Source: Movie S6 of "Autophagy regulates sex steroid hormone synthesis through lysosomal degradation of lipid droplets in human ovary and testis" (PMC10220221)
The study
The authors use human gonadal tissue and cultured granulosa cells, including primary luteinized granulosa cells collected from IVF patients at oocyte retrieval, to test whether autophagy takes part in steroid hormone production. They also compare cells from patients with normal luteal function (ovulation triggered with hCG) and defective luteal function (triggered with a GnRH analog).

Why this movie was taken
It belongs to a set of live confocal movies following lipid inside these cells. Here the cells were treated with hCG (10 IU/ml) and chloroquine (60 µM), which inhibits lysosomal breakdown. Green is BODIPY (lipid), red is LysoTracker (lysosomes), blue is the nuclear stain (Hoechst 33342 in the methods). The supplement says the patients had normal luteal function, but gives Movie S5 the same caption, and the main text suggests one of the pair shows defective luteal function; the patient group is therefore unsure. Single merged panel; 28 frames, about 1 min apart, clock 0 to 27 min. Scale bar 25 µm.

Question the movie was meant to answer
How are the lipid and lysosome signals distributed in these treated cells, and does their relation to each other change over time?

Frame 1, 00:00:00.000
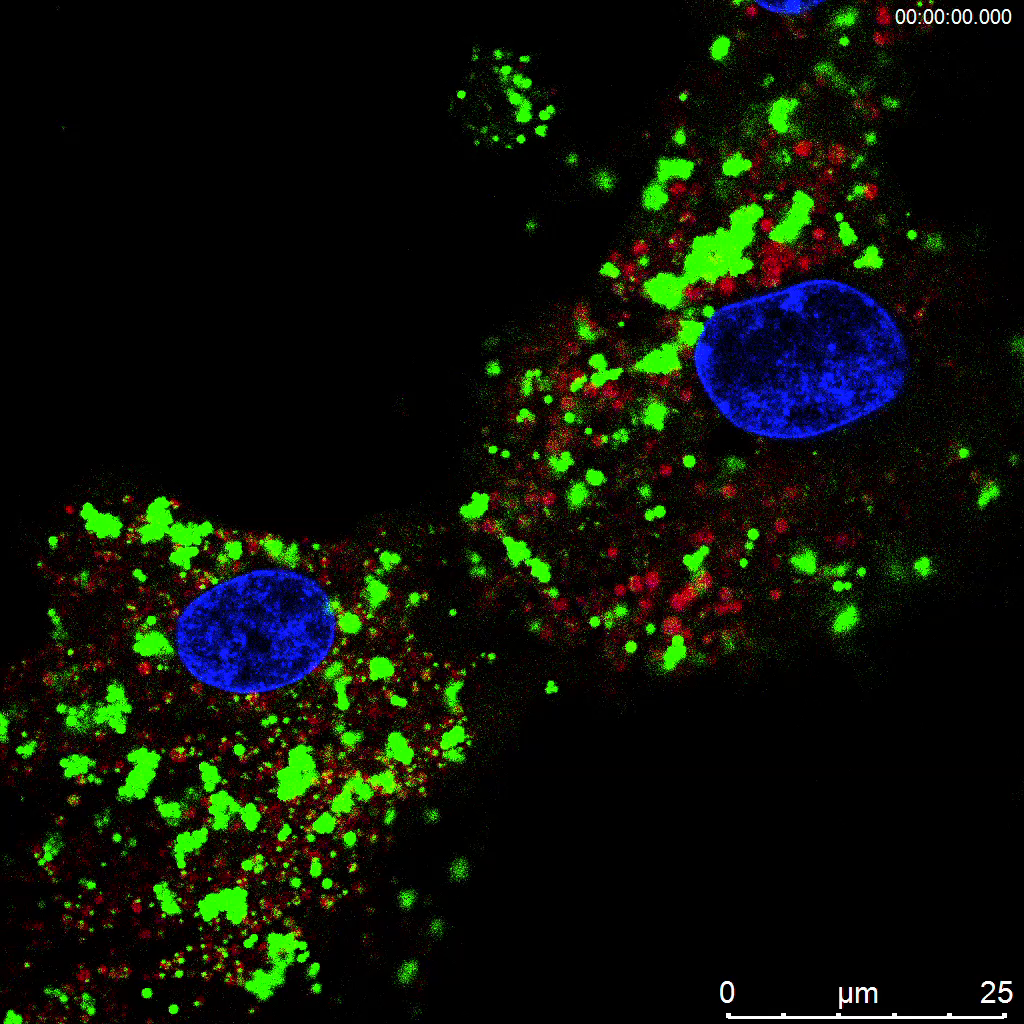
These are luteinized granulosa cells, which make progesterone from cholesterol stored largely as esters in lipid droplets. hCG acts through the LH receptor and cAMP/PKA to promote cholesterol release and its delivery to mitochondria, where steroid synthesis starts. Esters can be hydrolysed by cytosolic lipases or, in lipophagy, carried by autophagosomes to lysosomes and split by acid lipase. Chloroquine, a weak base trapped in lysosomes, raises their pH and impairs autophagosome fusion and degradation. The experiment therefore asks where lipid sits relative to lysosomes when hCG drives demand but the lysosomal route is blocked.

At the start, both main cells hold large lipid stores: BODIPY marks single droplets and clusters several micrometres across, some against the nucleus. The lysosomes still retain LysoTracker, so some acidity probably persists. In the cell with the larger nucleus they are round, about 1–1.5 µm wide, perhaps swollen by chloroquine, and mostly lie beside lipid rather than coinciding with it. The neighbouring cell has finer, more scattered lysosomes, and many small puncta there carry both signals, suggesting lipid in or touching acidic compartments; optical resolution cannot separate these. Saturated BODIPY could also hide lysosomes within the clusters. One frame without an untreated control cannot show a block in lipid turnover.

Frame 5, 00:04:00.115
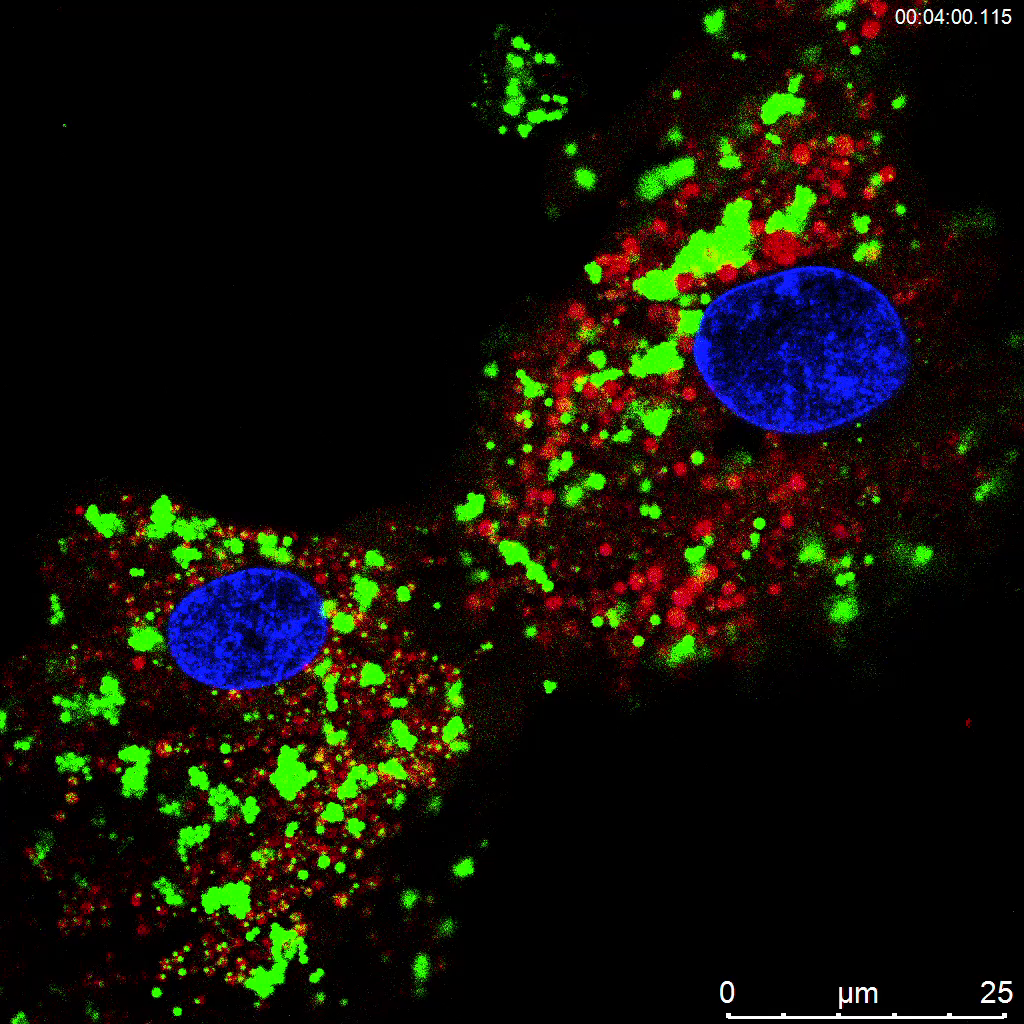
The lysosomes take up more LysoTracker minute by minute, by about three quarters in the larger-nucleus cell and a quarter in the neighbour, while the largest lipid stores change little. In the larger-nucleus cell, faint vesicles become distinct round bodies. A group wedged between the nucleus and the main lipid cluster brightens into a compact patch about 3.5 µm across; the lysosomes there may be clustering or fusing, but the movie cannot separate the two.

Lysosomal pH is evidently not fully collapsed. Chloroquine can raise LysoTracker signal in other cells (PMC7957661), yet untreated granulosa cells in this study's Movie S1 also brighten over their first minutes, so continued dye loading is at least as likely, and a small focus shift may contribute.

In the neighbouring cell, more puncta become strongly labelled by both dyes, but the number of lysosomes carrying some BODIPY does not grow, staying near 120–130. LysoTracker rose at sites that already held lipid, so this reflects better-stained lysosomes rather than new lipid delivery. LysoTracker also begins to rise over the largest lipid cluster. No droplet cluster is visibly engulfed or consumed over these four minutes.

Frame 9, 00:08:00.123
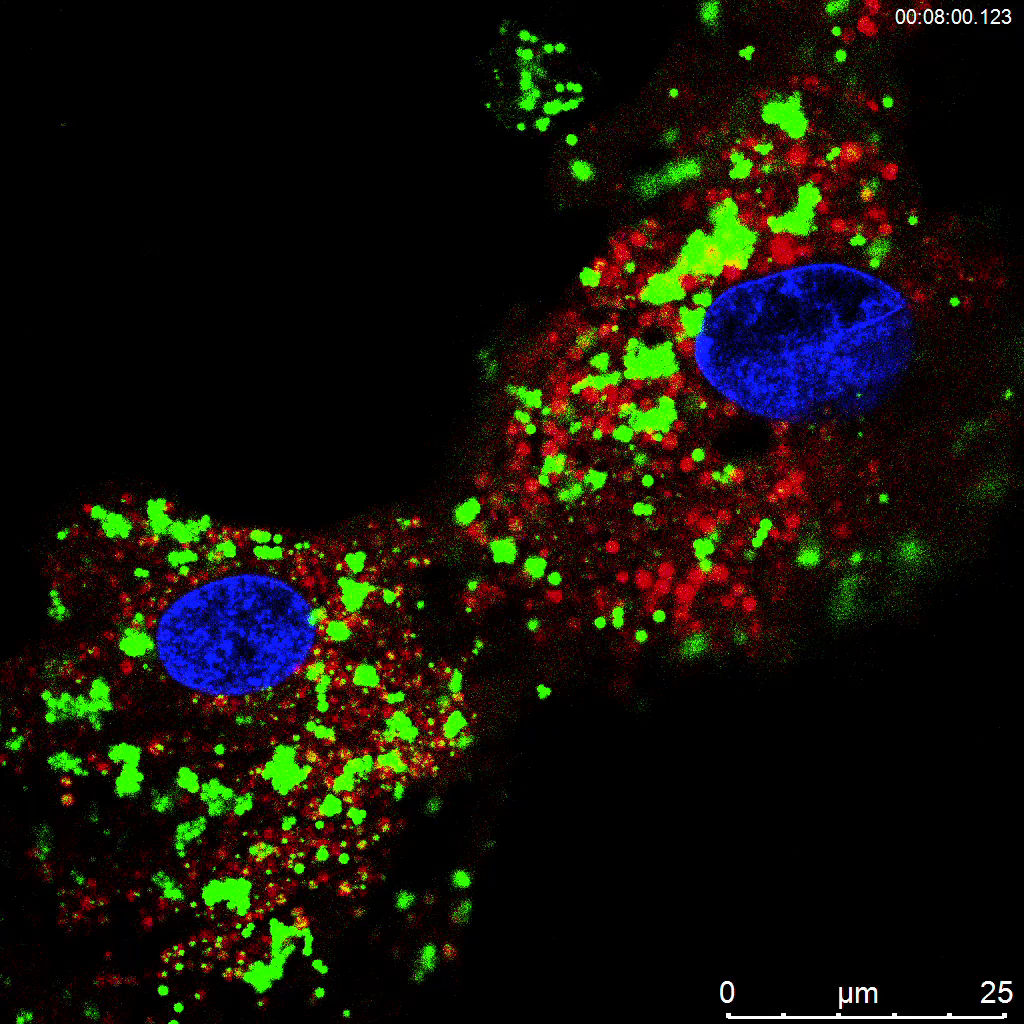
The two cells hold their lipid stores while their lysosomes stay stained and close by, with no visible lipid clearance in these four minutes. The largest cluster beside the larger nucleus keeps its place and area, about 24 µm², but two clusters nearby occupy more of the section: one grows from about 7 to 12.5 µm² and its neighbour from 10 to 13. Such fast growth more likely means that they are moving into the optical plane than that lipid is being made. The earlier LysoTracker rise largely levels off across the cell, and the compact lysosome patch persists without growing, so clustering or fusion there has probably not progressed.

Over the largest lipid cluster, however, LysoTracker keeps rising, and the dual-labelled area doubles from about 5 to 12 µm², half of the cluster. Lysosomes may be pressing between its droplets, but vesicles above or below them would look the same. The neighbouring cell keeps its dual-signal puncta as its nucleus and nearby lipid shift about 1 µm away from the larger-nucleus cell, probably slow cell movement.

The larger nucleus gradually shows a fold and a blurred edge, indicating a changed optical section, so the fading of peripheral droplets in that cell cannot be read as lipid consumption.

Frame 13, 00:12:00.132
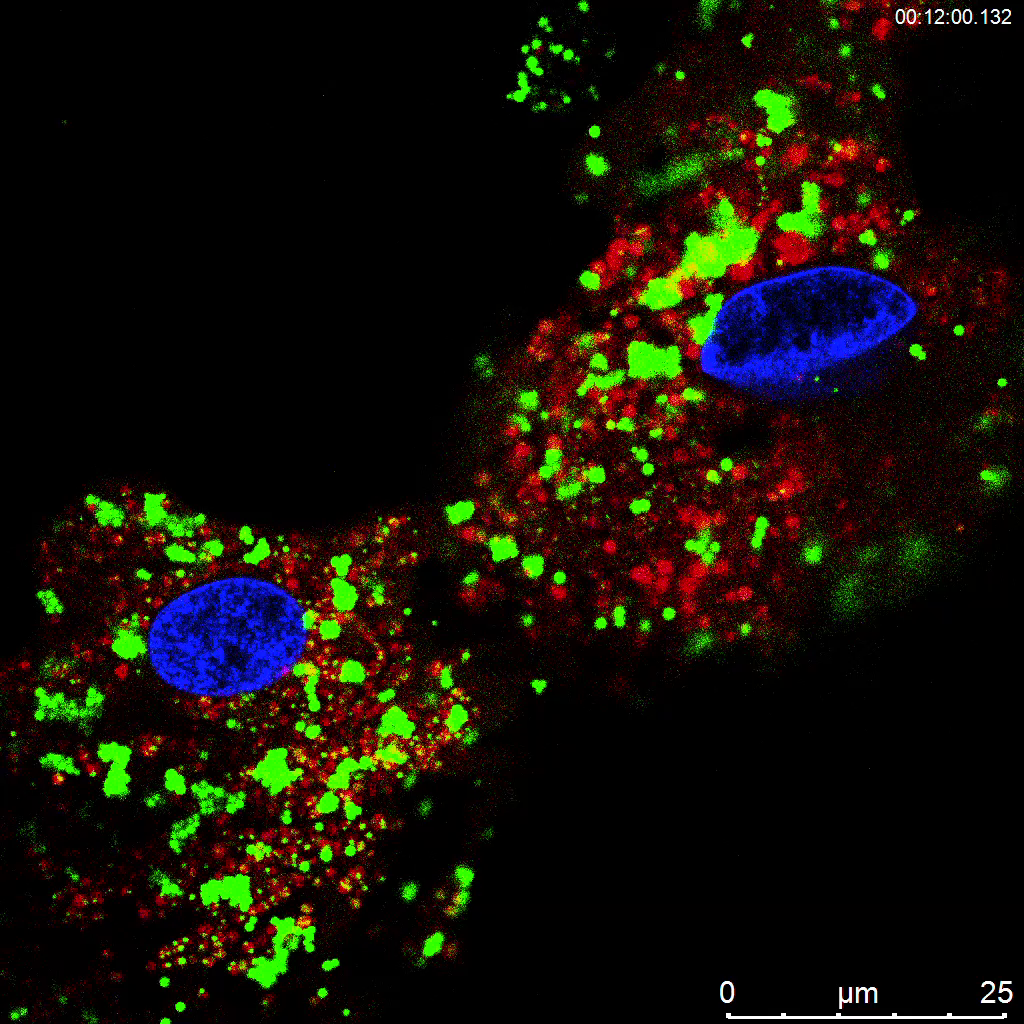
Part of the lipid store of the larger-nucleus cell disappears from view. One cluster about 4–5 µm across, near the nucleus, elongates by 9 minutes, breaks up by 10, and leaves scattered droplets among lysosomes by 12, while the cluster next to it stays intact. Droplets may be separating, which in other cells can expose more surface to cytosolic lipases under PKA signalling. But small droplets nearby gain only about a third of the area lost. The cluster had grown in section just before, and the nuclear profile shrinks by about a fifth over the same minutes, so most of it has probably left the optical plane. Bright lipid across the cell falls by a little over a tenth, which the same change could explain.

Dual signal continues to cover about half of the largest cluster, brightening only slightly, so the earlier spread of LysoTracker there has reached a plateau. The cluster's area falls by about 15%, no more than the nuclear profile does, which gives no clear sign of consumption. The compact lysosome patch persists beside it.

The neighbouring cell keeps its lipid clusters and dual-signal puncta while drifting slightly, so the two cells' lipid–lysosome arrangements remain distinct.

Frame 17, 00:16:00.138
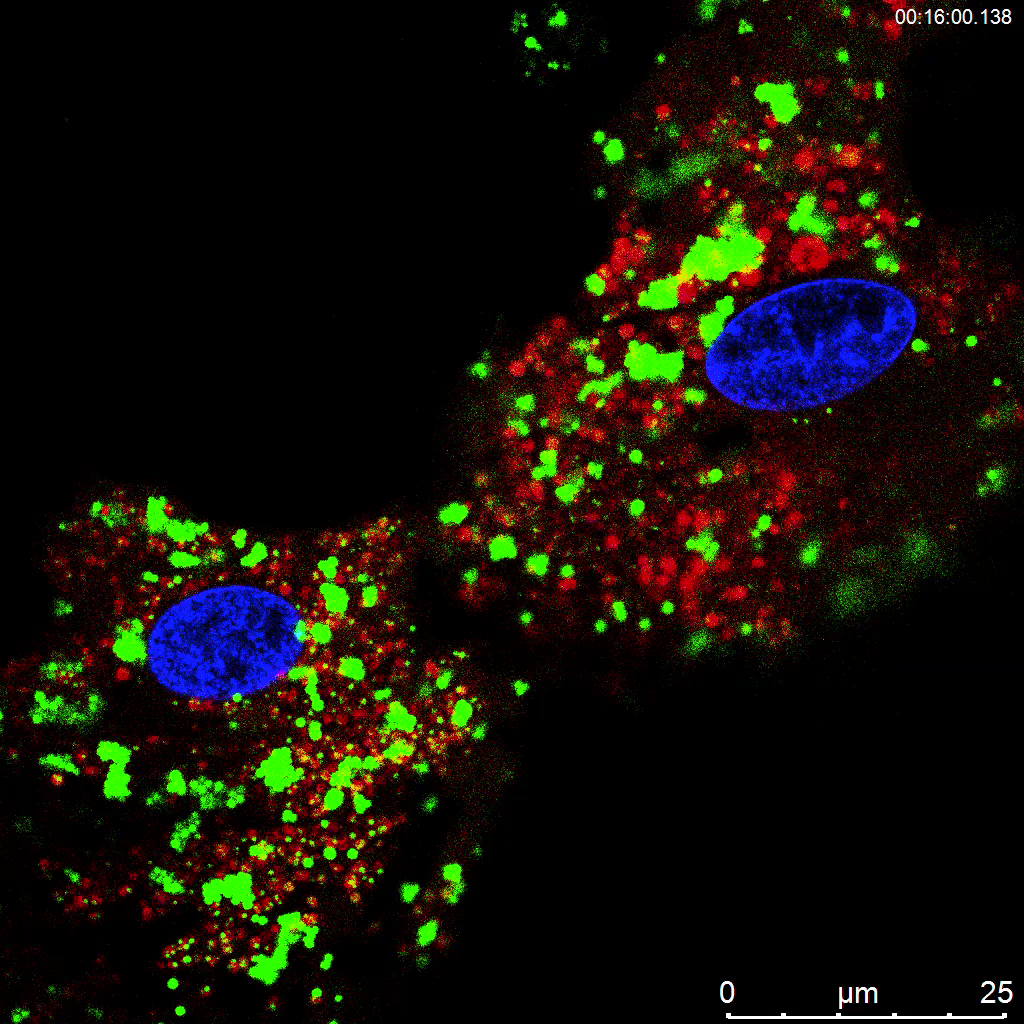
The lysosomes of the larger-nucleus cell remain stained and rounded, and its largest lipid clusters keep nearly the same area, although bright lipid elsewhere in the section thins slightly. The compact lysosome patch by the nucleus resolves into a round body about 3.5 µm across, whose centre is about a quarter dimmer than its rim by 15–16 minutes. This could be a ring of clustered lysosomes or one swollen compartment with poorly stained contents. Chloroquine can produce such swelling in other cells, but a new optical section through the same patch would also fit.

The dual signal over the largest lipid cluster shrinks by about a quarter and retreats toward its lower edge while the cluster keeps its size. The nuclear profile narrows further until about 14 minutes, then returns to its starting area with mottled chromatin, so the section is moving and overlap in depth now looks more likely than lysosomes pressing between droplets. Where one cluster broke up, no large cluster reappears and the small remnants also dwindle, so dispersal into lasting droplets gains no support.

The neighbouring cell retains its lipid clusters and fine dual-signal puncta, without visible net transfer of lipid into lysosomes.

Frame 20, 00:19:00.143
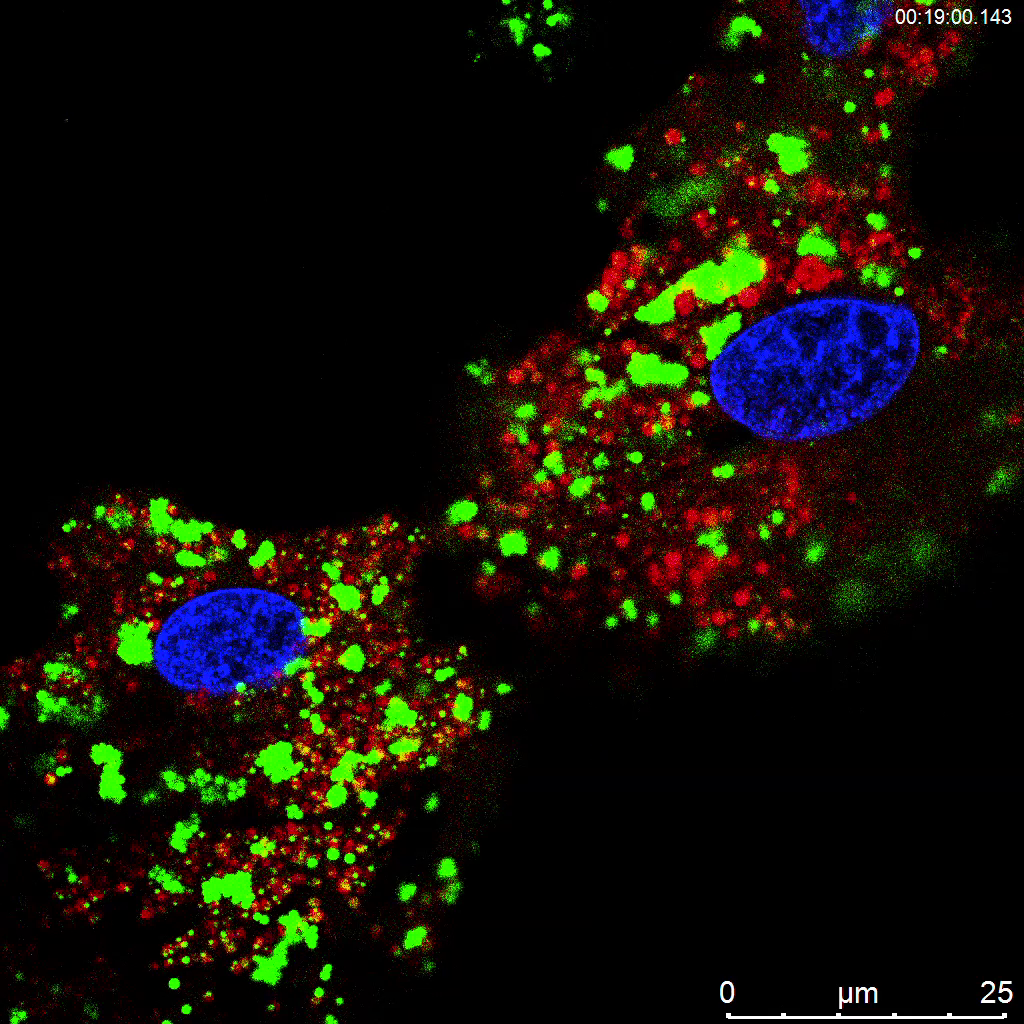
The cytoplasm of the larger-nucleus cell is being drawn in toward its nucleus along the arm that leads away from the neighbour, carrying its lipid stores. The outlying lipid cluster in that arm travels nearly 5 µm, mostly in the last two minutes, while the nucleus moves about 2 µm with its adjacent clusters moving 1–2 µm, and the cytoplasm beyond the nucleus barely moves. Because the neighbouring cell also stays nearly still, stage drift cannot explain this. Actomyosin contraction is a likely cause, but actin is unlabelled. Behind the moving region a second nucleus comes back into the field, where its tip had shown in the first two minutes; without a visible boundary, it could belong to an adjoining cell or make this cell binucleate. On the opposite side, the margin facing the neighbour also starts to draw in, by about 1 µm.

The largest lipid cluster becomes smoother without lengthening, and the rounded lysosome body loses its dim centre, weakening the idea of one swollen compartment. Compression or a changed optical section could reshape both, since the nuclear profile also broadens. Lysosomes still lie beside lipid with little overlap here, while the neighbour keeps its dual-signal puncta. This movement therefore brings no visible lipid clearance.

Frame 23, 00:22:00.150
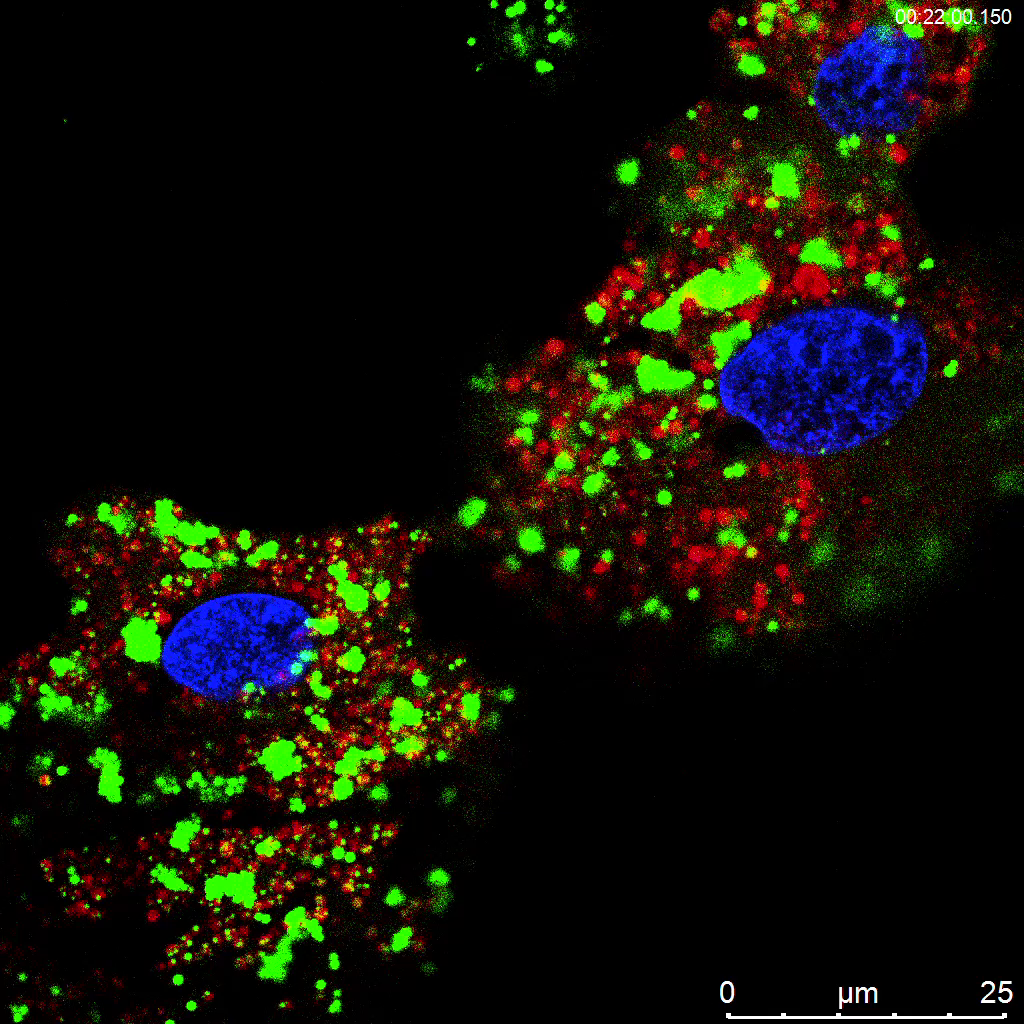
The cytoplasm leading to the second nucleus keeps retracting toward the larger nucleus, but the movement is slowing, as in a stretched process that shortens after its far end loosens. The second nucleus advances about 7 µm, roughly 3 µm of it in the first minute and less than 2 µm in the last. The outlying lipid cluster follows by 2–3 µm, mostly in the first minute, and the larger nucleus shifts only 1–1.5 µm, so the intervening cytoplasm shortens. Detachment is a guess, since adhesions and actin are unlabelled. The second nucleus arrives among its own lipid and lysosomes beyond a narrowed waist, which favours a separate cell. On the opposite side, the margin facing the neighbour draws in by another 1.5 µm. In the neighbour, a narrow cleft free of lipid and lysosomes widens between the nuclear region and a lobe that stays in place, perhaps cytoplasm thinning as the cell is stretched.

The main lipid clusters and the rounded lysosome body persist side by side. Diffuse BODIPY begins to rise through the larger-nucleus cell's cytoplasm, around lysosomes as much as in them. Lipid blurred from other depths as the cell draws in would explain this better than delivery to lysosomes, though more dye uptake is possible. The neighbour retains its dual-signal puncta, and some lipid signal overlaps its nuclear edge, probably by lying above or below it.

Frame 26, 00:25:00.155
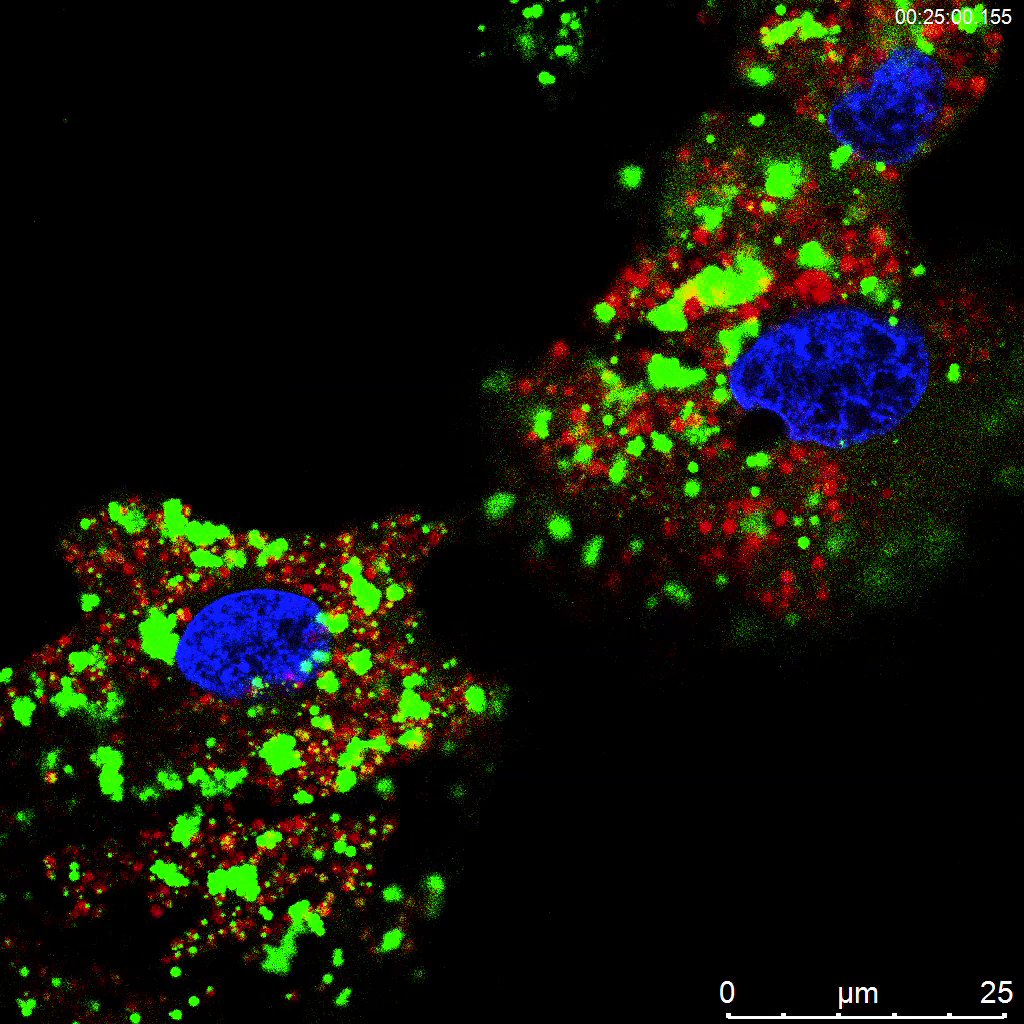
The larger-nucleus cell draws in its margin facing the neighbour faster: lipid droplets there move about 2–3 µm inward while the nucleus shifts 1 µm or less. The neighbour's nearest corner extends about 2.5–3 µm toward that margin, and its nucleus and the far side level with it follow by 1–1.7 µm, while its lower lobe beyond the cleft barely moves. An adhesive link could be pulling it along, though active protrusion would look similar. The second nucleus advances another 2.5 µm, but the outlying lipid cluster has stopped.

Beside the larger nucleus, the unstained compartment, present from the start as a dark, flattened area, now looks round, about 4.5 µm across, and fits a concave notch in the nuclear edge. It lacks both BODIPY and LysoTracker, so it is not a lipid droplet or a well-acidified lysosome. A chloroquine-swollen vacuole that has lost its acidity is possible, but so are another vacuole or a changed optical section.

The main lipid clusters and rounded lysosome body persist, as do the neighbour's dual-signal puncta. BODIPY keeps rising in both cells, and bright lipid in the neighbour covers about a tenth more area, as expected if retraction packs more lipid into the section. Lysosomes gain no more BODIPY than their surroundings in the larger-nucleus cell.

